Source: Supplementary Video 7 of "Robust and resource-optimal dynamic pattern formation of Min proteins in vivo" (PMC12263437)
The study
The authors engineered Escherichia coli (MG1655 background) so that the amounts of the division-site proteins MinD and MinE can be tuned separately, and film how MinD is distributed in living cells at different expression levels and growth rates. MinD binds the inner membrane in its ATP form; MinE stimulates its release.

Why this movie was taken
It is an example of MinD behaviour over time, cited where the authors discuss cells with high MinD levels. Green is msfGFP fused to the N-terminus of MinD. Live cells lie on a growth-medium agarose pad, normally at 37 °C, under a widefield fluorescence microscope. Single panel, one channel. Images were taken every 2 s; the printed clock, read as min:s, runs from 00:02 to 02:00 over 60 frames. Scale bar 5 µm. The authors note that photobleaching affects such series. The exact strain, inducer doses, growth medium and any cephalexin treatment (used in some experiments to block division) are not stated for this movie.

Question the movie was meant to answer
How is GFP-MinD distributed along the cell, and does that distribution change over two minutes?

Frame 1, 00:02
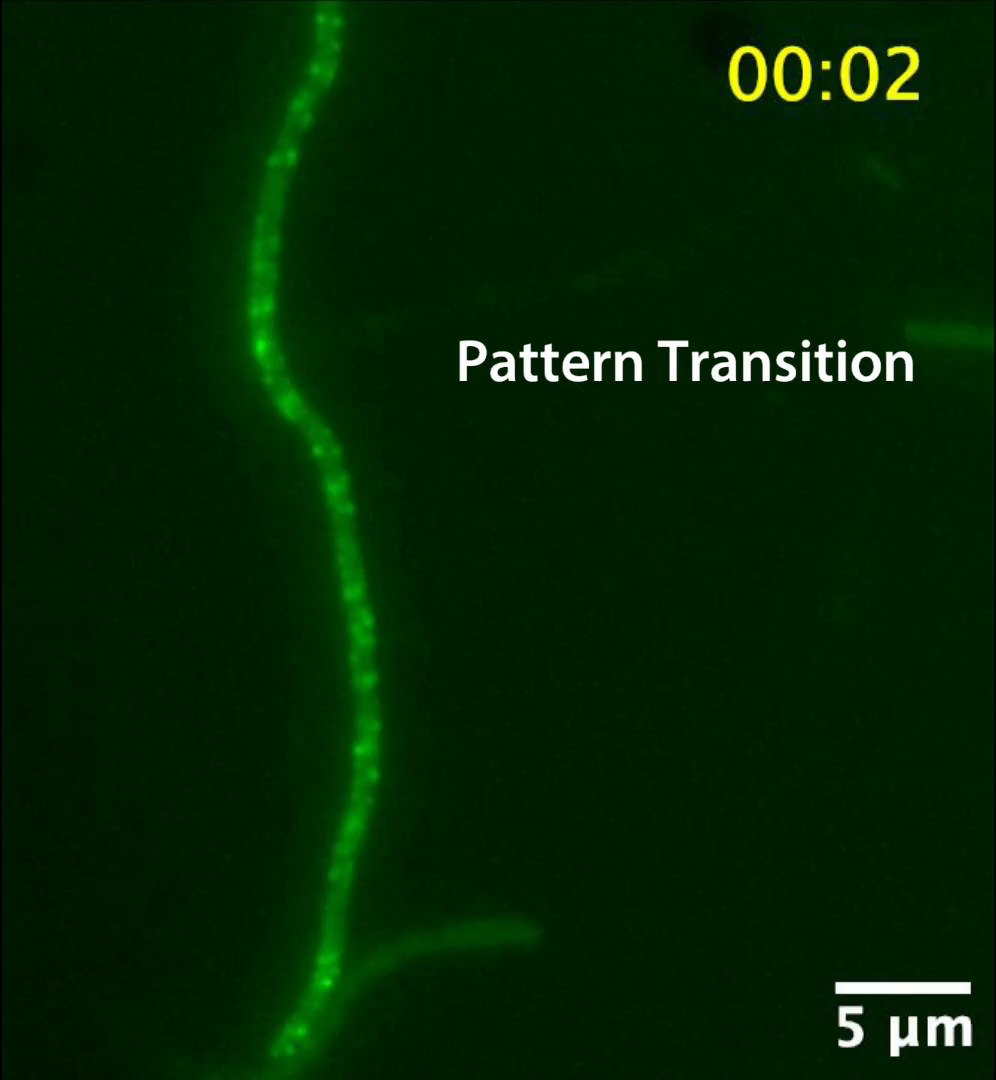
This filamentous *E. coli* cell carries MinD along its entire visible length, with no polar cap or broad empty zone, so the usual large-scale Min pattern is absent at this moment. In normal-length cells, ATP-bound MinD dimerises, binds the inner membrane cooperatively and recruits MinE. MinE then triggers ATP hydrolysis and release, and MinD reloads with ATP in the cytoplasm before rebinding elsewhere. That cycle sweeps MinD from pole to pole in roughly a minute or less; MinC rides along and keeps FtsZ rings away from the poles. In long filaments, the same chemistry typically gives several MinD bands that alternate in place.

The experiment asks what pattern forms when MinD is abundant, and whether it lasts. Here msfGFP-MinD forms many submicron clusters, several along the cell edges, over a continuous paler signal. They are probably small membrane patches of MinD, though fusion-protein aggregates could look similar, and one frame cannot show whether they turn over. The cell runs more than 40 µm without an obvious septum, so division has been blocked, either by excess MinD with MinC or by cephalexin. The neighbouring cell is dimmer and smoother, suggesting that it holds less MinD.

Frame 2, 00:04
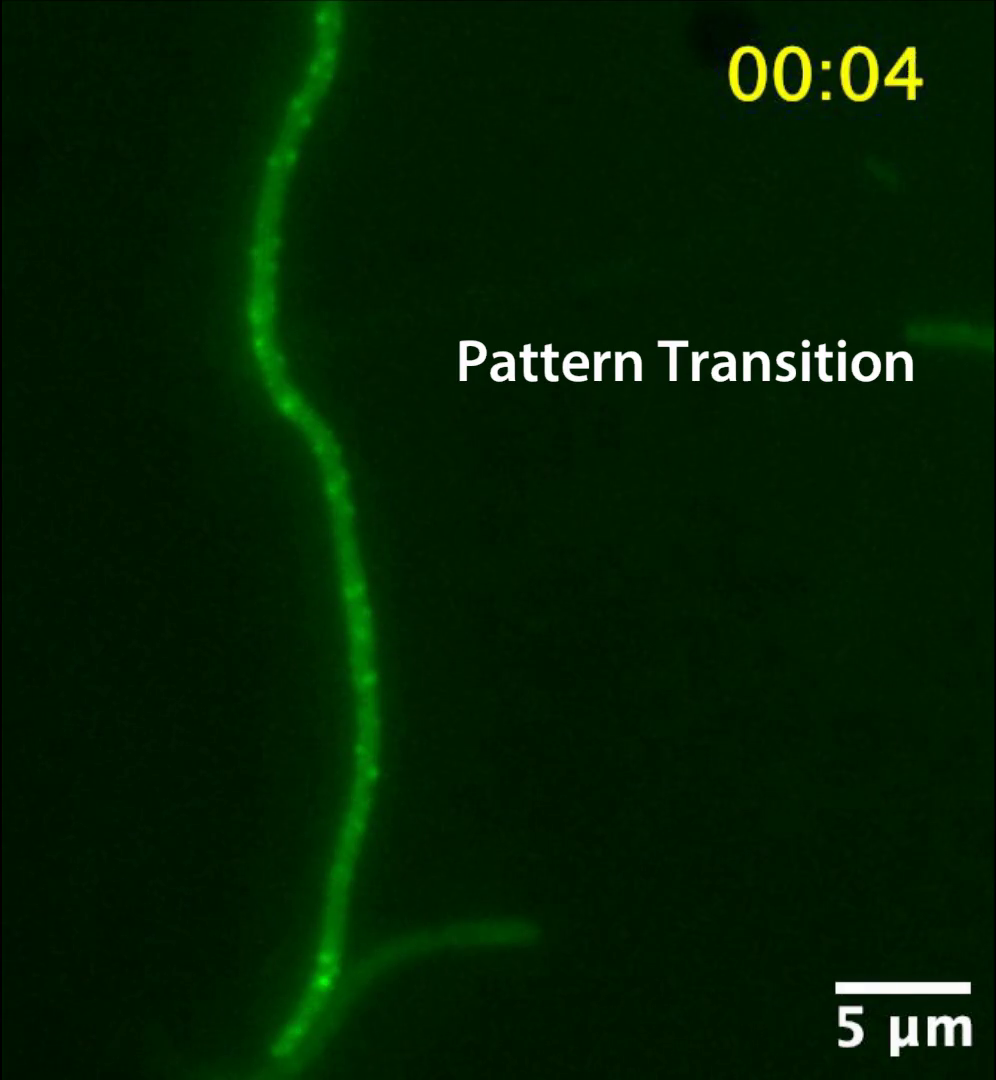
The cell still spreads MinD along its whole visible length, but many of the small clusters have weakened within two seconds, leaving a smoother signal. Persistent foci, such as those at the bend, along the middle stretch and near the lower end, stay in place, while many neighbouring ones fade into the continuous MinD signal.

Such uneven loss would fit MinE stimulating ATP hydrolysis and releasing MinD from small membrane patches, with the freed protein entering the cytoplasm or rebinding nearby. If so, the fading foci are unlikely to be inert aggregates, although the persistent ones could still be. Uniform bleaching should dim clusters and background in proportion, so it does not easily explain the smoothing, but a slight focus shift could. No band, cap or cleared zone has formed: any redistribution so far is local, and two time points cannot establish a pattern transition.

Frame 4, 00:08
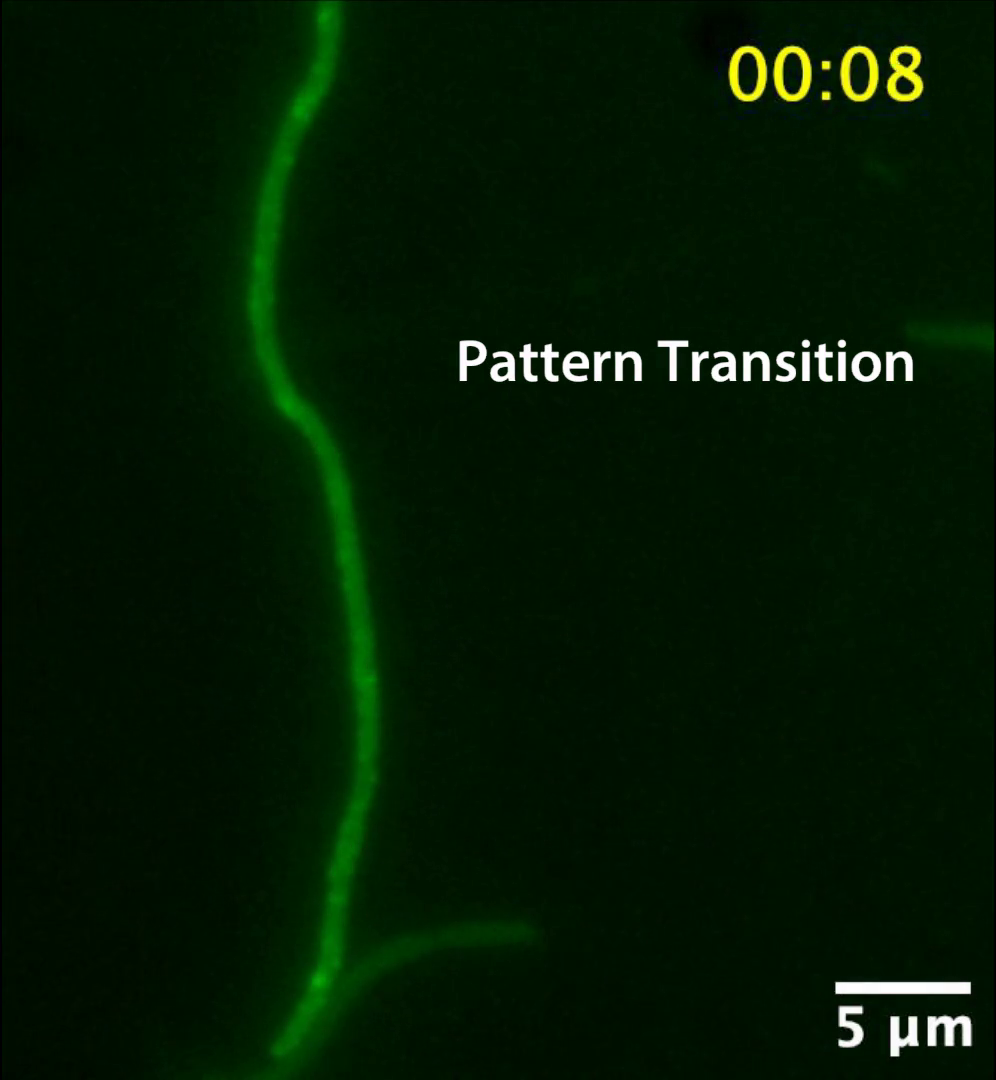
The filament has now lost nearly all its MinD clusters, leaving MinD spread almost evenly along its length. Most foci were gone by 00:06. The longer-lived ones at the bend, mid-filament and near the lower end had faded to faint spots by 00:08, which weakens the earlier suggestion that they are inert aggregates.

The fading happens within seconds along more than 40 µm, with no travelling front. Cytoplasmic MinD, which in other work diffuses at roughly 10 µm²/s, would cover only about 10 µm in that time, so the patches probably dissolve locally and in parallel, either by MinE-stimulated release or because a shared condition, perhaps the illumination, shifts the binding balance. Released MinD may rebind evenly or stay in the cytoplasm; this view cannot tell which. Bleaching probably explains the overall dimming, also slight in the neighbour, but not the selective loss of foci; focus drift remains possible. No band or cleared zone has appeared.

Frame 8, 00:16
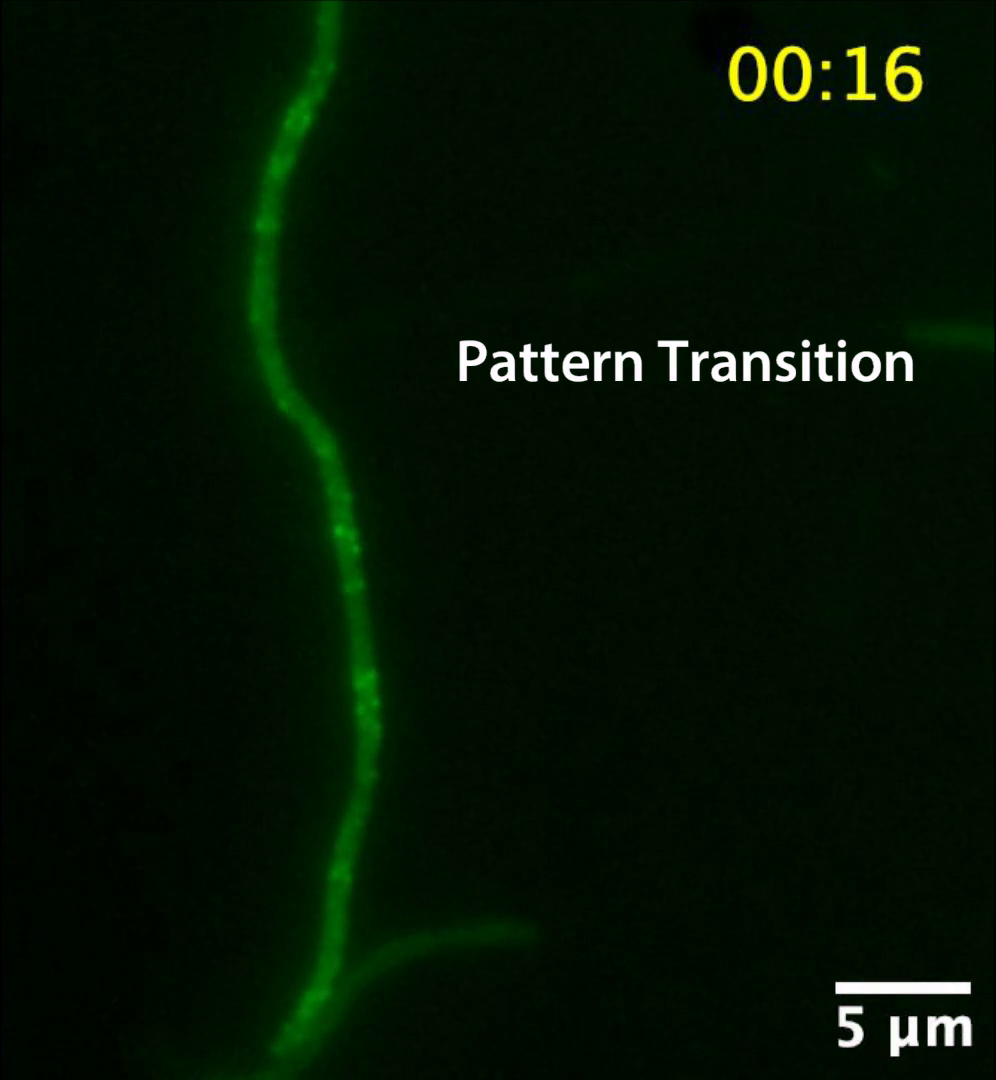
The filament is gathering MinD into clusters again, so the smooth state at 00:08 was transient. Graininess returns by 00:10, and by 00:12 distinct foci stand below the bend; several stay in place and sharpen through 00:16, suggesting local capture rather than a travelling wave. MinD–ATP released earlier has probably reloaded and is binding cooperatively where some MinD already sits, until MinE catches up.

This recovery argues against irreversible light damage, which an earlier note left open. A focus excursion could still blur and restore foci, but the return is uneven: two mid-filament stretches about 5–6 µm apart are now rich in foci, while the stretch between them, and the bend that earlier held a bright focus, remain smoother. That unevenness may be the start of a longer-range pattern in which clustered zones draw MinD from their surroundings. However, the intervening stretches still carry clear signal, so these are not yet true bands, and one recovery does not establish an oscillation.

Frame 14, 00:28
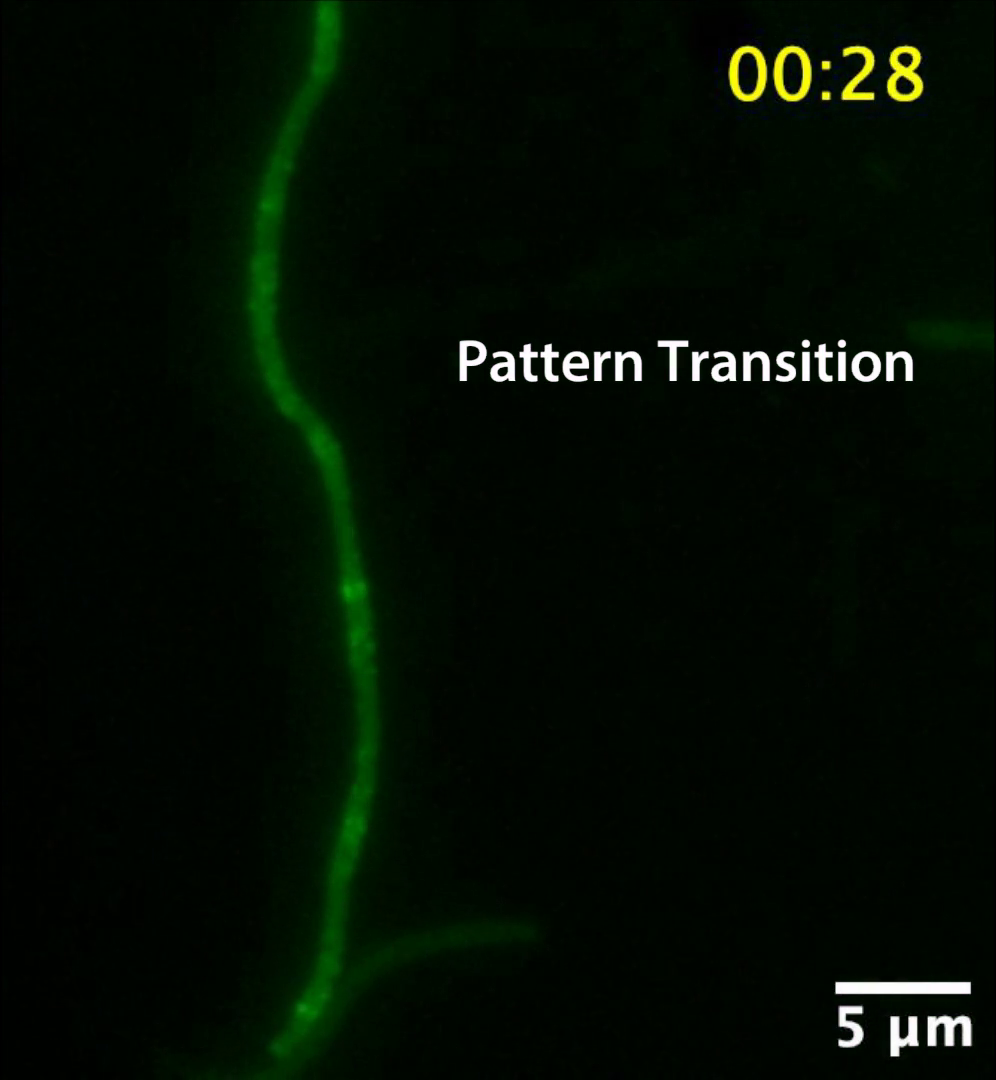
The filament is now swapping its rich and poor stretches. The two mid-filament zones that held MinD at 00:16, about 6 µm apart, have faded, and the smooth stretch between them now carries the brightest focus. Part of this exchange is travel toward the lower end: the lower zone passes through intermediate positions and lies 4–5 µm further down by 00:28, at roughly 0.3–0.4 µm/s, and the zone well above the bend creeps the same way. The middle focus instead appears at a new site around 00:24, between the two old zones, so MinD from either could feed it.

Individual clusters do not appear to slide: that focus stays put from 00:24 to 00:28. Patches probably dissolve by MinE-stimulated release while reloaded MinD binds where MinE is scarce. In models of reconstituted waves, MinE accumulates at the trailing edge (PMC3854456); here it is unlabelled.

Bleaching or focus drift cannot easily produce opposite changes in adjacent stretches. MinD still fills the gaps, and one exchange cannot separate a travelling wave from alternation in place.

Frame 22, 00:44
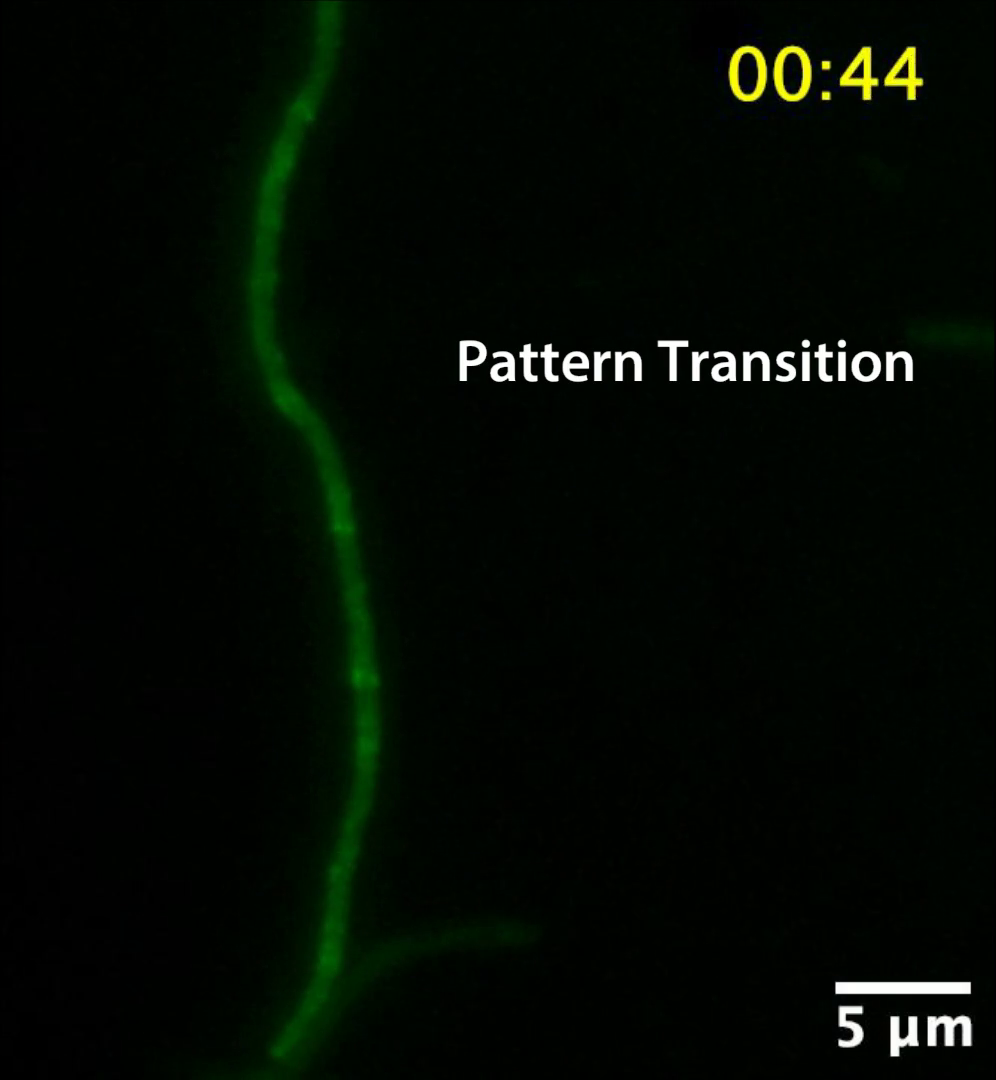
The filament swaps its MinD zones again, and no single direction now covers the whole cell. Above the bend, MinD moves toward the lower end: the zone at the top of the view shifts 5–6 µm down by 00:44 (about 0.4 µm/s), and MinD leaves the bend by 00:38 as a focus forms at the kink some 4 µm below. Further down, MinD looks closer to alternating in place. The bright upper mid-filament focus stays put until 00:34 and then fades; by 00:38 MinD has gathered about 2.5 µm above and 3.5 µm below it, on stretches it also held at 00:16. The lower zone likewise gives way to MinD about 3 µm above it.

From 00:38 to 00:44 the main sites stay fixed: the kink and two sites below it, each 5–6 µm apart. The finer clusters between them fade, and the two lower sites narrow to short bars across the cell, probably as MinE clears the weaker patches. A return after some 24 s suggests a cycle of release and rebinding, though one return does not establish a period. MinD still fills the gaps.

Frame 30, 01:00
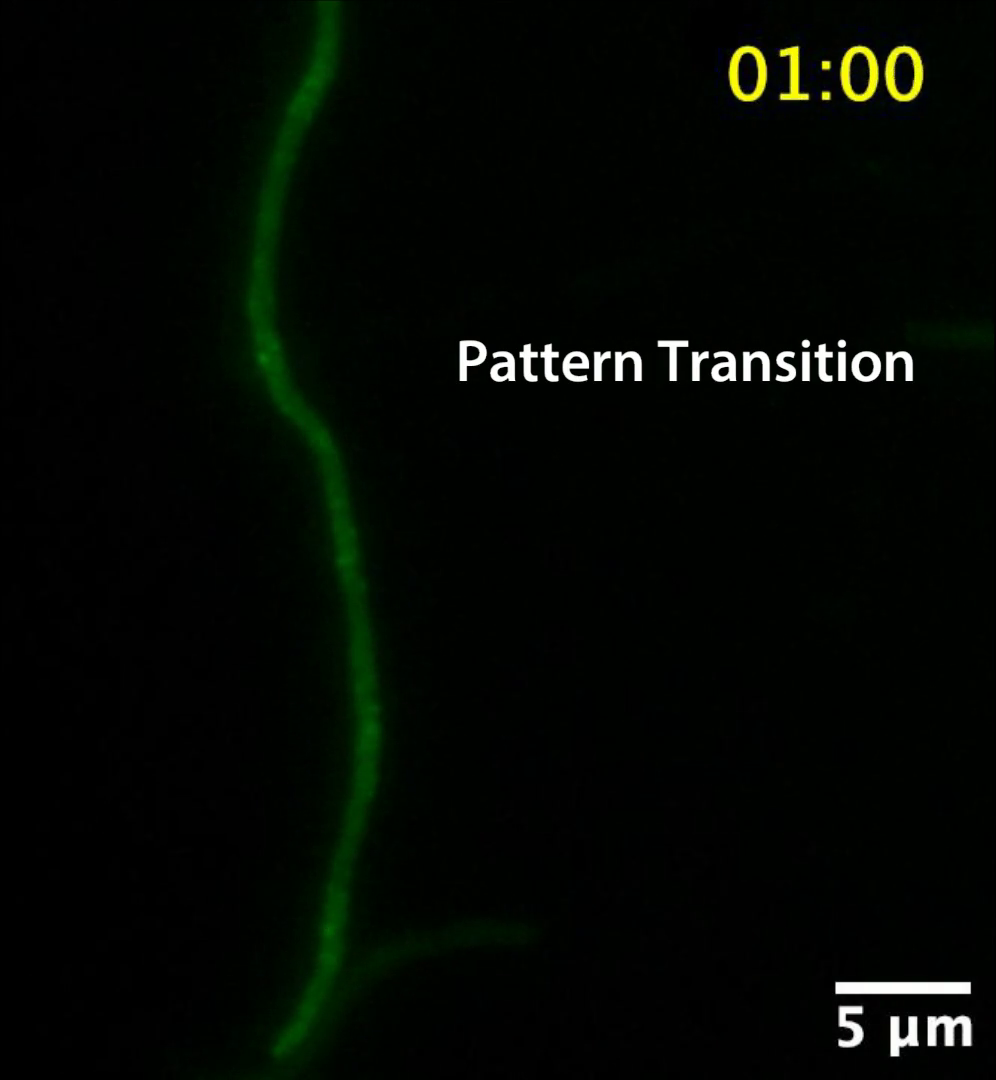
The filament clears its held MinD sites and fills the stretches between them once more. Both short bars are gone by 00:46, too fast for a division septum, and MinD is briefly almost even along the cell. By 00:50 new clusters lie about 3 µm above the lower bar and about 5 µm below it, on the same stretches that MinD held near 00:30, while the bar's own site is smoother. By 00:58 MinD is returning to the stretch just below that bar's site, and the clusters below have mostly faded.

Neighbouring stretches thus take turns roughly every 10 s and refill after about 20–22 s. Probably MinE-released MinD reloads with ATP and binds where MinE has thinned out, so half a cycle inverts the pattern. The alternation is not purely in place: below the kink, MinD edges upward from 00:48 to 00:58 at about 0.25–0.3 µm/s through intermediate positions, while near the bend it drifts about 2 µm down from 00:52 to 00:58. The cell may therefore be mixing standing and travelling waves.

MinD still fills the gaps, so the waves are shallow.

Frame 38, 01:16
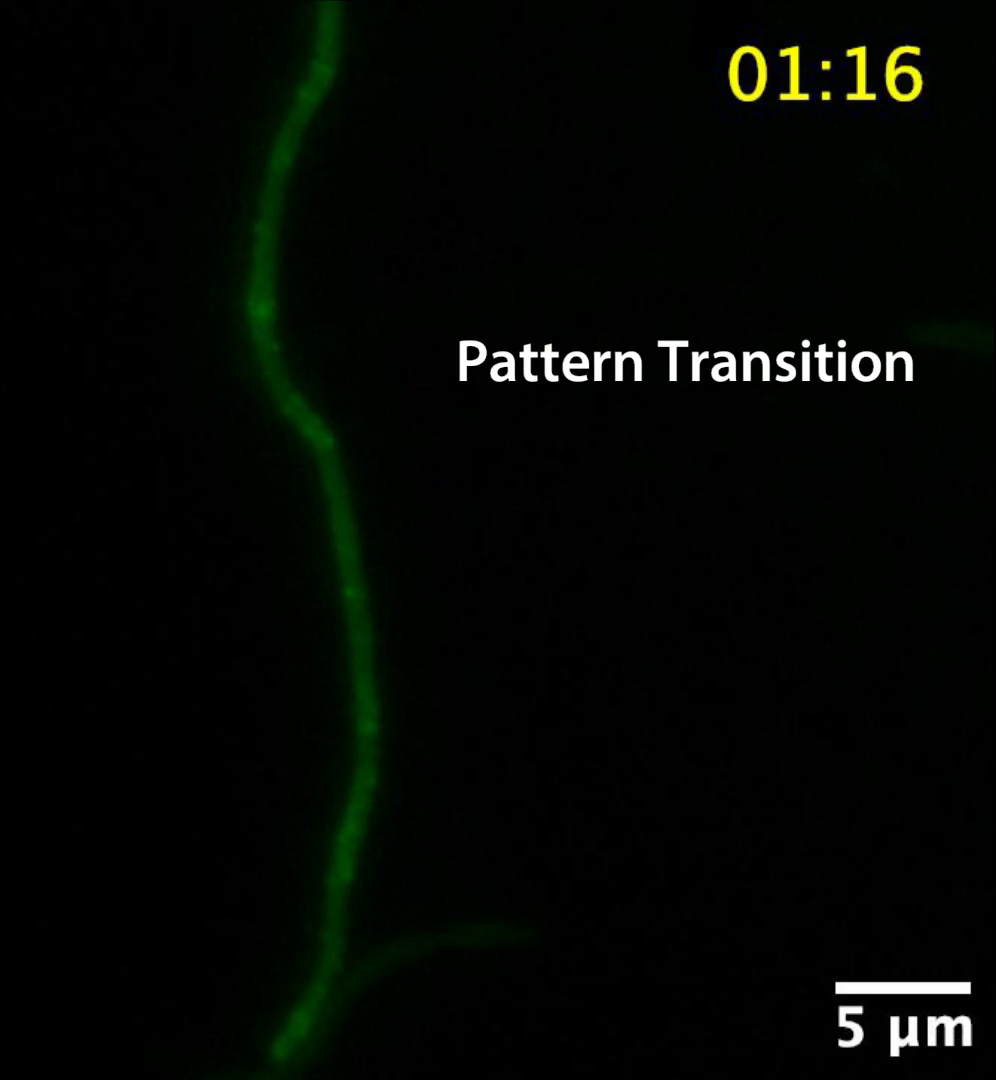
The filament is now passing MinD zones upward through the stretch below the bend. The zone beside the neighbouring cell's contact gains foci until about 01:06, then fades as MinD accumulates 4–5 µm above it by 01:12. Above that, MinD moves from mid-filament through intermediate positions and reaches the kink by about 01:10, roughly 6 µm at 0.4–0.5 µm/s. That continuity makes upward waves the better description here, although the lowest zone mostly steps to the neighbouring stretch, as alternation in place would also look.

The speed is what the cycle itself predicts: zones about 8 µm apart that refill every 20 s or so would advance at 0.4 µm/s. Direction may depend on which flank MinE has most recently cleared; MinE is unseen here.

The upper part of the cell does not join this travel. MinD just below the bend disappears by 01:08, then fills the bend itself by 01:12 while the kink is still rich. By 01:16 the mid-filament zone has thinned to isolated foci, one new patch appears ahead of the rising lower zone, and MinD never clears any stretch.

